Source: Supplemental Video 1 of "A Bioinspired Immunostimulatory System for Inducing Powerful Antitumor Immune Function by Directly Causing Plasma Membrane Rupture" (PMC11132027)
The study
The authors make "AMDs", porous particles about 11 µm across, from RAW 264.7 mouse macrophages that carry the photosensitizer Ce6 on surface glycoproteins and have been frozen in liquid nitrogen. Ce6 generates reactive oxygen species under 660 nm red light. The authors test what the particles do to cultured mouse tumour cells, with and without light.

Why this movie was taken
It belongs to the live imaging of 4T1 mouse mammary tumour cells with AMDs bound, on a confocal microscope whose 660 nm laser (about 0.35 W/cm²) supplies the light. The file is one greyscale transmitted-light panel with black borders; no fluorescence is shown, so AMDs and 4T1 cells are not marked apart. The caption does not state the treatment; the illuminated condition is likely but not certain. A time stamp (bottom left) and a blue scale bar (bottom right) are too small to read reliably. Frame interval and scale are not stated.

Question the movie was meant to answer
Does the appearance of 4T1 cells with bound AMDs change during light exposure, and if so, how and when?

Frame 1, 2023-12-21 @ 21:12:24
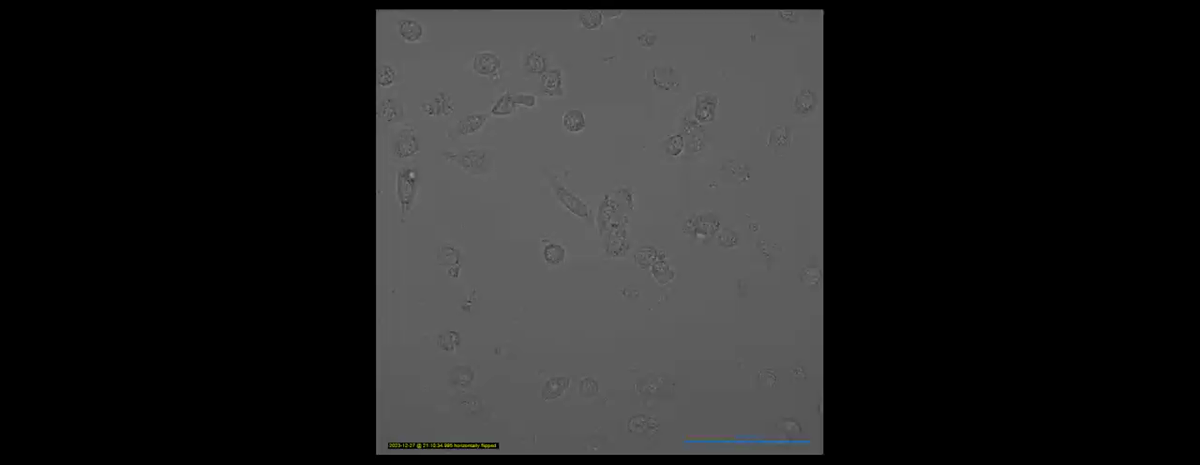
The system pairs living 4T1 mammary tumour cells with dead partners. AMDs are freeze-killed macrophages that cannot crawl, engulf or signal actively, but their surface glycoproteins still carry Ce6. Under 660 nm light, Ce6 passes energy to oxygen and makes mainly singlet oxygen, which travels only about a tenth of a micrometre in lipid before it decays, and less where targets are dense (PMC6143606). Damage should therefore begin where an AMD touches a tumour cell, at membrane lipids and proteins. The experiment asks whether that contact is enough to break the tumour cell's control of its volume, cortex and adhesion.

At this point several tumour cells still appear to hold their shape by adhesion and cytoskeletal tension: a spindle-shaped cell near the centre and tapered cells elsewhere stay elongated, with intact outlines. Others are round with sharp edges, so they could be weakly attached, mitotic or stressed 4T1 cells, or AMDs. Granular bodies pressed against cells in the clusters are probably AMDs, but without a label they could be tumour cells or debris. Some faint, grainy bodies are rendered too poorly to classify. No free-standing balloon is clear yet, but the lower cell of the lower central cluster carries a smooth cap with few organelles, and an angular cell has a smooth arm. The cortex may therefore already be failing locally, and light exposure may have begun.

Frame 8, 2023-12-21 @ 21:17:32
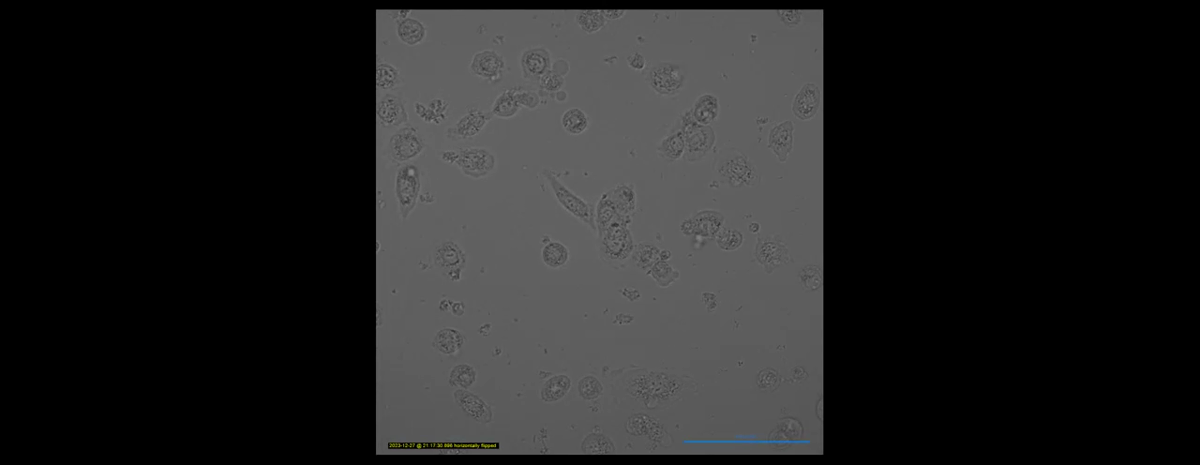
Blebbing begins within minutes on several cells, which suggests that their membranes are losing hold of the actin cortex. In the upper pair, the lower partner, angular at the start, becomes rounded and granular beside smooth, pale spheres. These appear around 21:13:30, and the largest has since expanded. From about 21:14:30 an angular cell near the right edge pushes a small smooth knob from its tip, and by the end a cell at the bottom edge carries a clear sphere. These protrusions probably contain cytosol without organelles. Ordinary blebs are retracted over one to two minutes by a newly formed cortex (PMC4632591); the pair's spheres have lasted about four. That fits osmotic swelling or failed cortical repair after membrane oxidation, but neither light nor the type of death is established. The neighbouring angular cell has also softened, its arm becoming smooth lobes.

The response is uneven: the spindle cell still holds its tension and adhesions. The image sharpens over these minutes, so the wider gain in granularity is not evidence of damage.

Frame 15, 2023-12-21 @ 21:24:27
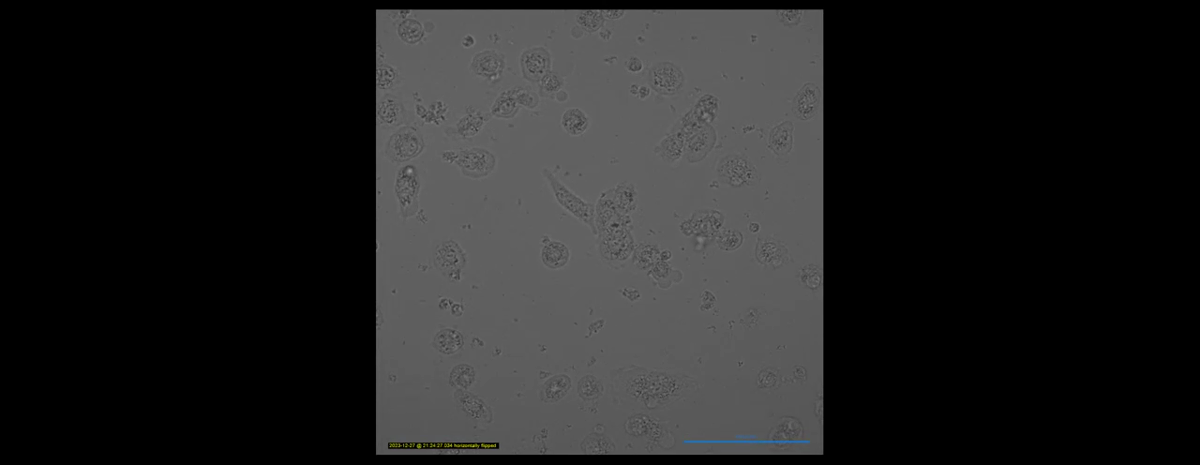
Damage has spread well beyond the first pair: more cells are losing cortical control and probably their barrier to water and ions. In that pair, the largest bleb swells further and then fades almost into the medium, while a smaller one persists; the knob on the right-hand angular cell swells and pales in the same way. Swelling with loss of refractive contrast suggests that protein-rich cytosol is being diluted or is leaking through a permeabilised membrane, which fits oncotic or lytic death better than ordinary retracting blebs. From about 21:19:30 pale spheres form on two cells along the upper edge, and the softened lobes of the lower central cluster become rounded balloons. By about 21:22 an elongated cell near the lower left begins to push a pale lobe from its end.

Other cells change shape: the spiky cell loses most of its projections and gains a smooth margin, while the tapered cell's pointed tail fills out into a clear, blunt lobe, so its tip has lost tension as cytosol swells away from the granular body. Several cells show clear rims around granular centres, probably for the same reason. The spindle cell stays elongated but looks grainier, so its adhesions outlast any internal injury. Drifting bodies may be loose AMDs or debris. Without an unlit control, light remains only the likely cause.

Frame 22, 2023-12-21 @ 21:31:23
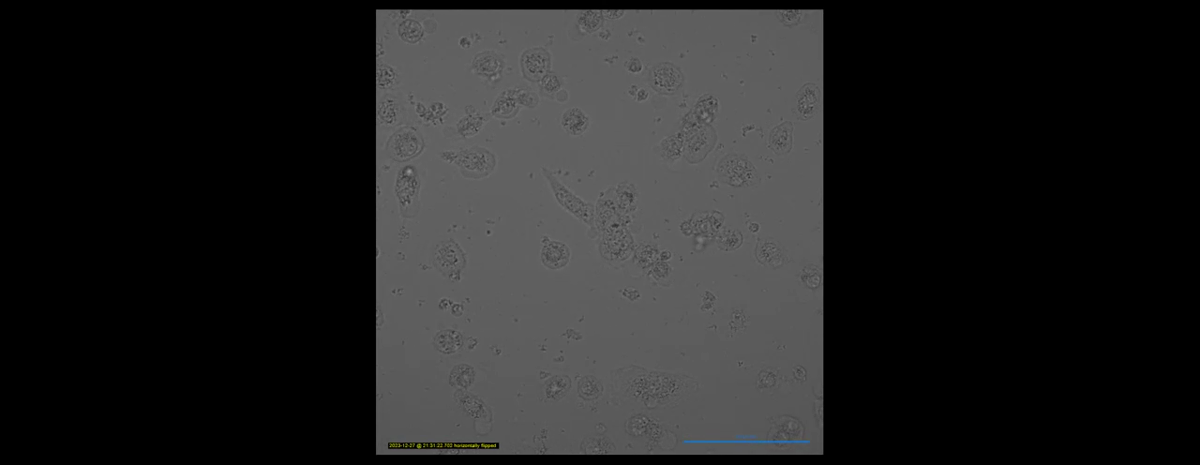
Membrane failure now advances cell by cell, while most cell bodies hold the swollen, granular state they had already reached. In the lower central cluster, the balloons keep their outlines at first, then fade within a few minutes to a faint trace, and the cell bodies stay put. They follow the same course as the first large bleb, which is now lost against the medium. Repeated fading without visible retraction favours dilution or leakage of bleb cytosol, or rupture, over actomyosin repair, although a dye-entry test would be needed to show permeability. The balloons on the two upper-edge cells also grow and pale.

Many further sites fail. The spindle cell's lower process shortens and is replaced by a small sphere by about 21:28, so tension and cortex are lost there while the rest of the cell stays elongated and anchored. A bleb swells from the flank of the central cluster beside it. Very pale spheres also emerge below the central cluster, beneath the cell at the right edge, and beside small round cells at the lower left and lower right, while the lobe on the elongated lower-left cell keeps growing. The staggered onset could reflect differences in AMD contact, Ce6 dose or antioxidant capacity.

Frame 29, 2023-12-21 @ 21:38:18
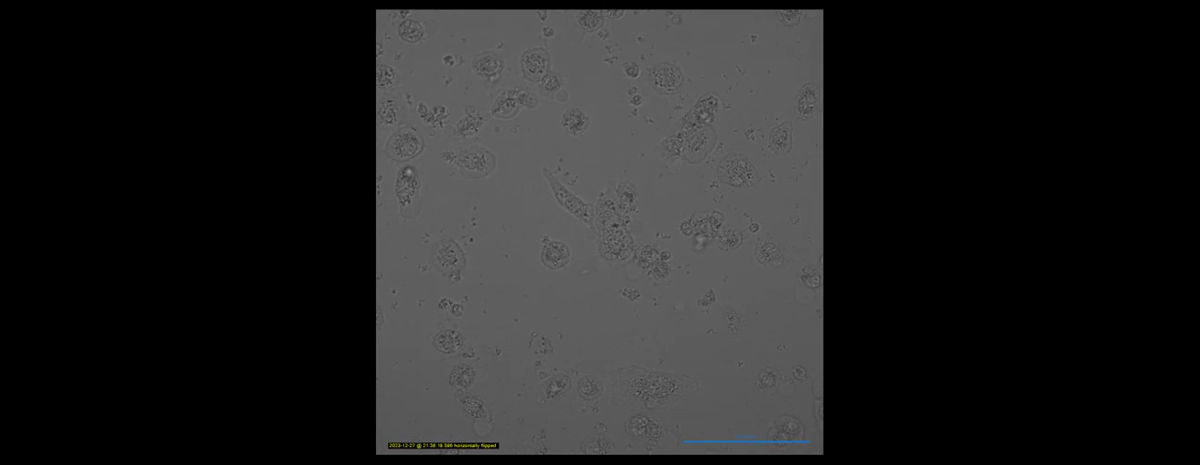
The tumour cell bodies have largely reached a plateau, but their membranes have not: older balloons dissolve into the medium while paler ones keep swelling. Most cells keep the same rims and granular centres, with little sign of renewed spreading, retraction or repair. The balloon beside the round cell at the upper left fades while its cell body stays put, and those on the other upper-edge cell and on the flank of the central cluster disappear, repeating the earlier course and again favouring dilution, leakage or rupture.

The very pale spheres below the central cluster, beneath the right-edge cell and beside the small lower-right cell become round and easier to see as they enlarge, and further ones appear beside a small round cell near the bottom and at the top of the central cluster. Other balloons persist, including the small sphere beside the upper pair and the lobe on the elongated lower-left cell. Their membranes may remain sealed enough to hold cytosol, but without enough working cortex to pull it back.

The spindle cell body barely moves, and its tip sphere swells and pales until it is hard to see. Residual adhesions or a stiffened, oxidised cytoskeleton could preserve the cell's shape passively. Small loose bodies drift past anchored cells, so their movement is probably not cell migration.

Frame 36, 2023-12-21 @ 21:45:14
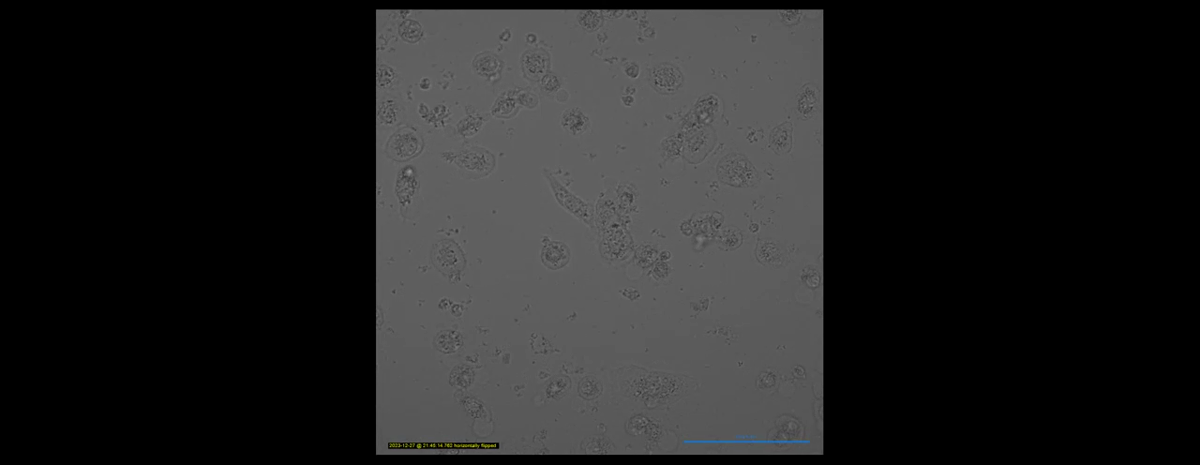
The tumour cells have lost visible cortical control but not yet come to rest osmotically: their bodies neither respread nor pull in their margins, yet pale balloons on several of them are still filling. Granular centres change little from minute to minute, and the spindle cell keeps its outline without advance or retraction. In healthy adherent cells, actin-driven ruffling would usually be evident over this time, so cortical dynamics have probably stopped, perhaps through ATP loss or oxidative damage, although stillness alone does not prove death.

The spheres beneath the right-edge cell and beside the small lower-right cell widen by roughly a tenth, which for a sphere is about a third more volume, and a new pale lobe grows at the edge of a cell near the bottom. No bleb is pulled back. Slow water entry through a leaky membrane, without a cortex to oppose it, would produce this. The balloons on the lower-left cell and beside the upper pair change little, so water entry there has probably come close to balance. In the upper-right cluster, the upper cell's clear rim has become more distinct.

Two ragged bodies in the lower right loosen and shift while nearby cells stay anchored. They are probably weakly held debris or AMD aggregates. More fine particles are visible, but drift or settling could explain them as well as cell fragmentation.

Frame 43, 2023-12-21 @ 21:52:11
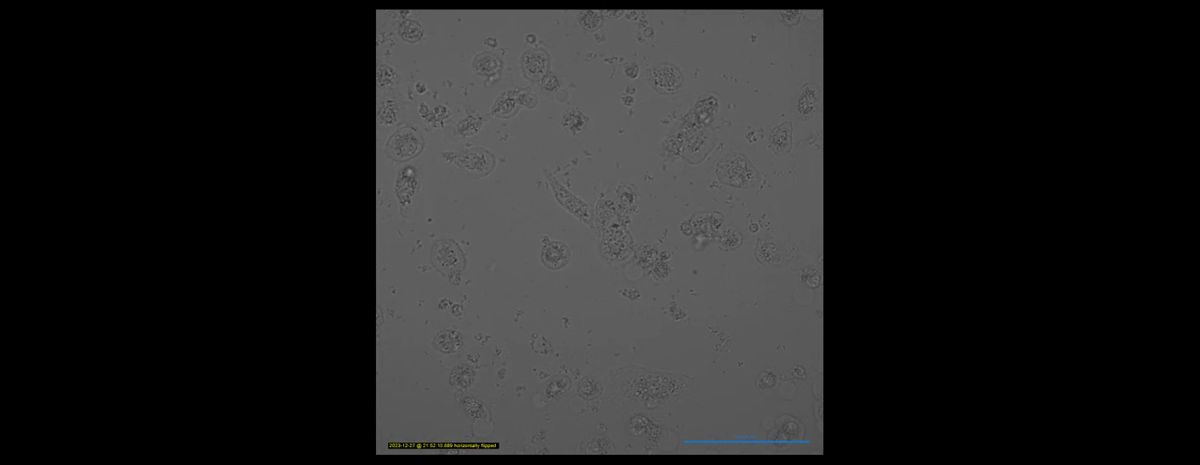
The tumour cell bodies remain arrested, but membrane failure still reaches new cells. Over seven minutes I see no respreading or retraction, and granular centres keep their positions. The spindle cell and the large spread cell near the bottom hold their outlines, which residual adhesions or a fixed cytoskeleton could maintain without active tension. Against this still background, a small pale sphere emerges beside the cell in the lower right corner within the first few minutes and grows, and the pale lobe on the cell near the bottom rounds up into a balloon. These late sites suggest that damage accumulates slowly, or that these cells met fewer AMDs or less oxidant, but the movie cannot tell which.

The older balloons mostly persist: those on the lower-left cell and beside the upper pair are still there, and the pale sphere below the central cluster keeps a closed outline at nearly constant size. Rupture is unlikely for this one, which is probably a closed membrane whose cytosol is dilute. In the upper-right cluster, the upper cell's clear rim creeps slightly farther from the granular body as it pales, consistent with slow continued swelling.

Unattached material also moves. One ragged aggregate drifts steadily past the anchored cells while loosening, and small round bodies near the upper left shift too. These are probably debris or detached AMDs carried by medium flow, not crawling cells.

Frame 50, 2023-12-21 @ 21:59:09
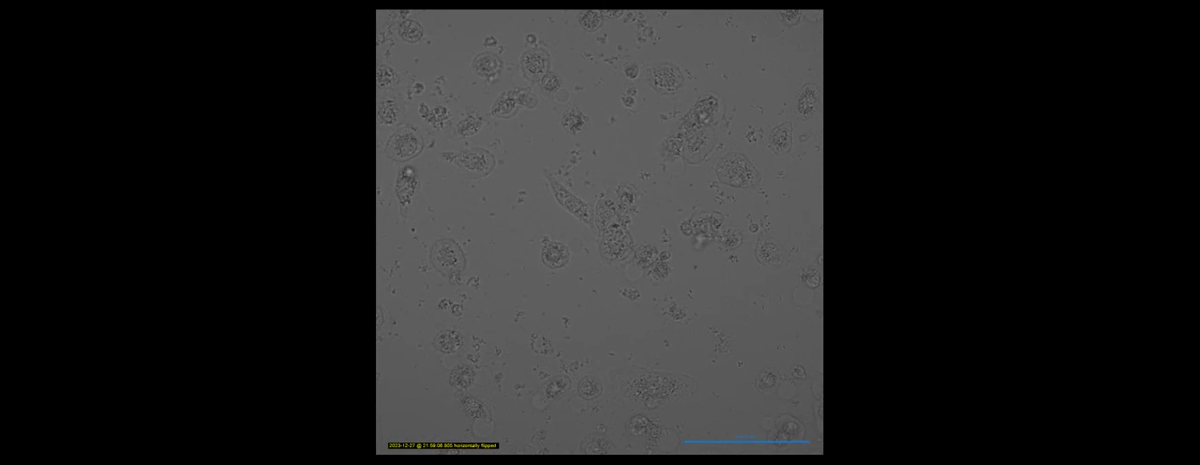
The tumour cells' bodies stay arrested, now for about twenty minutes, yet a cell that had kept its balloon-free outline until now fails: the round cell left of the central cluster puts out a faint smooth sphere at about 21:54, which reaches roughly half the cell's width within five minutes. Its late onset shows that the population has not finished responding, even though spreading, retraction and recovery of volume are absent.

The balloon beside the upper pair, the lower-left balloon and the pale sphere below the central cluster all persist, with little further growth. In living cells, blebs are retracted over one to two minutes (PMC4632591), so these membranes probably lack a contractile cortex and are close to osmotic balance. If light is still being delivered, the slowing response may mean that Ce6 has bleached or that most cells have little responsive machinery left; the movie cannot separate these.

The loose material grows more abundant, with roughly a third more fine particles between cells than at the start of the interval. A small aggregate first seen against the spindle cell's shaft slides away into open space and stops within about four minutes, so it was probably passing debris that then stuck. The ragged lower-right aggregate has also stopped. Settling and shedding from damaged cells could both supply this material.

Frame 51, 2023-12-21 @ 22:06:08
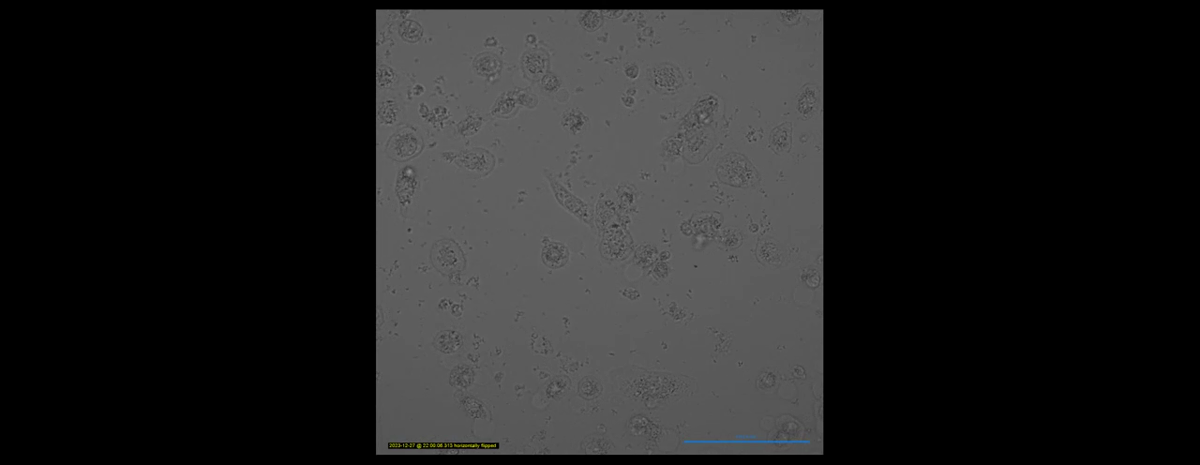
The tumour cells do not visibly change over this last step, which lasts only about one minute by the clock in the frame (22:00:06), so it adds little evidence of its own. The spindle cell, the granular cell with a narrow end to its left and the large spread cell near the bottom keep their outlines and most of their internal granule pattern. A minute is long enough to catch ordinary ruffling or bleb retraction, and neither is seen, which fits stopped cytoskeletal remodelling, though small organelle movements could escape detection here.

The final state is a culture of anchored, granular bodies, many with a clear rim or a pale, smooth balloon. The balloons beside the upper pair, on the lower-left cell, below the central cluster, beneath the right-edge cell and beside the round cell left of the central cluster all keep closed outlines from one minute to the next. Membranes that hold a round shape are probably still continuous, even if they leak small solutes, and none is being pulled back.

Small particles shift among the anchored cells, and one compact body near the upper left changes position or orientation slightly. Passive movement of loose debris or AMDs explains this better than renewed cell motility.

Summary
The AMDs carry Ce6 on dead macrophage membranes, so illumination should make short-lived singlet oxygen where they touch 4T1 cells. The stamps run from about 21:10:34 to 22:00:06 at one frame per minute, so the movie lasts about 50 minutes; the first and last labels (21:12:24, 22:06:08) do not match them. At the start several cells are tapered or spindle-shaped, as expected of adherent cells under tension, although one already has a smooth cap. Blebs appear from about 21:13:30, and by 21:17 at least three cells carry them. By 21:24 many cells have rounded, gained clear rims around granular centres, or put out smooth balloons. Between 21:20 and 21:40 several early balloons swell and fade into the medium while cell bodies stay put, which fits cytosol dilution or leakage after membrane and cortex failure. From about 21:26 paler spheres emerge on further cells, and many enlarge slowly and persist. After about 21:38 cell bodies are still, with no recovery, but new balloons continue at single cells: in the lower right corner at about 21:47 and beside the round cell left of the central cluster at about 21:54.

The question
Yes, 4T1-like cells change, but the movie answers the question only partly. Rounding, tail loss and the first blebs occur mainly between about 21:10 and 21:24; new sites are most frequent to about 21:38 and become rare, without stopping, by 21:55. The cell bodies reach a plateau; their membranes do not. Swelling, organelle-free balloons and no recovery fit lytic or oncotic death better than classical apoptotic shrinkage and fragmentation (oncosis combines volume increase with blebbing, PMC3513597), but they do not identify a pathway or prove death. The first frames are poorly rendered, so increased granularity alone is weak evidence. Without an unlit control, AMD label, light-onset mark or dye, the movie cannot attribute the change to light or AMD contact.

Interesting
1. Balloons have two fates. Several early ones, such as the largest on the upper pair and the knob on the right-hand angular cell, fade within about 10 to 15 minutes; others, such as the small one beside the upper pair and the lower-left one, last more than 35 minutes. The lasting membranes may be closed but leaky only to small solutes, and the fading ones leaky to proteins or ruptured; height relative to focus could also alter contrast. Confidence: high in the two time courses, low on mechanism. Test with cytosolic GFP, a membrane dye, graded dextrans and osmotic protectants.

2. The spindle cell keeps its body shape while neighbours round or balloon, although its lower process shortens into a sphere between about 21:24 and 21:30, and that sphere later fades. Oxidation may stiffen its cytoskeleton, or residual adhesions may hold a dead cell in place; it might also be alive but less damaged. Confidence: high in the shape, low in the cause. Test with LifeAct, a viability dye and laser cutting to measure recoil.

3. The isolated round cell above the spindle cell loses its smooth margin between 21:24 and 21:38 and becomes a ragged granular mass without a visible balloon. It could be a second mode of tumour-cell failure, or a degrading AMD. Confidence: moderate in the change, low in identity. Test with separately labelled AMDs and 4T1 cells, propidium iodide and caspase reporters.

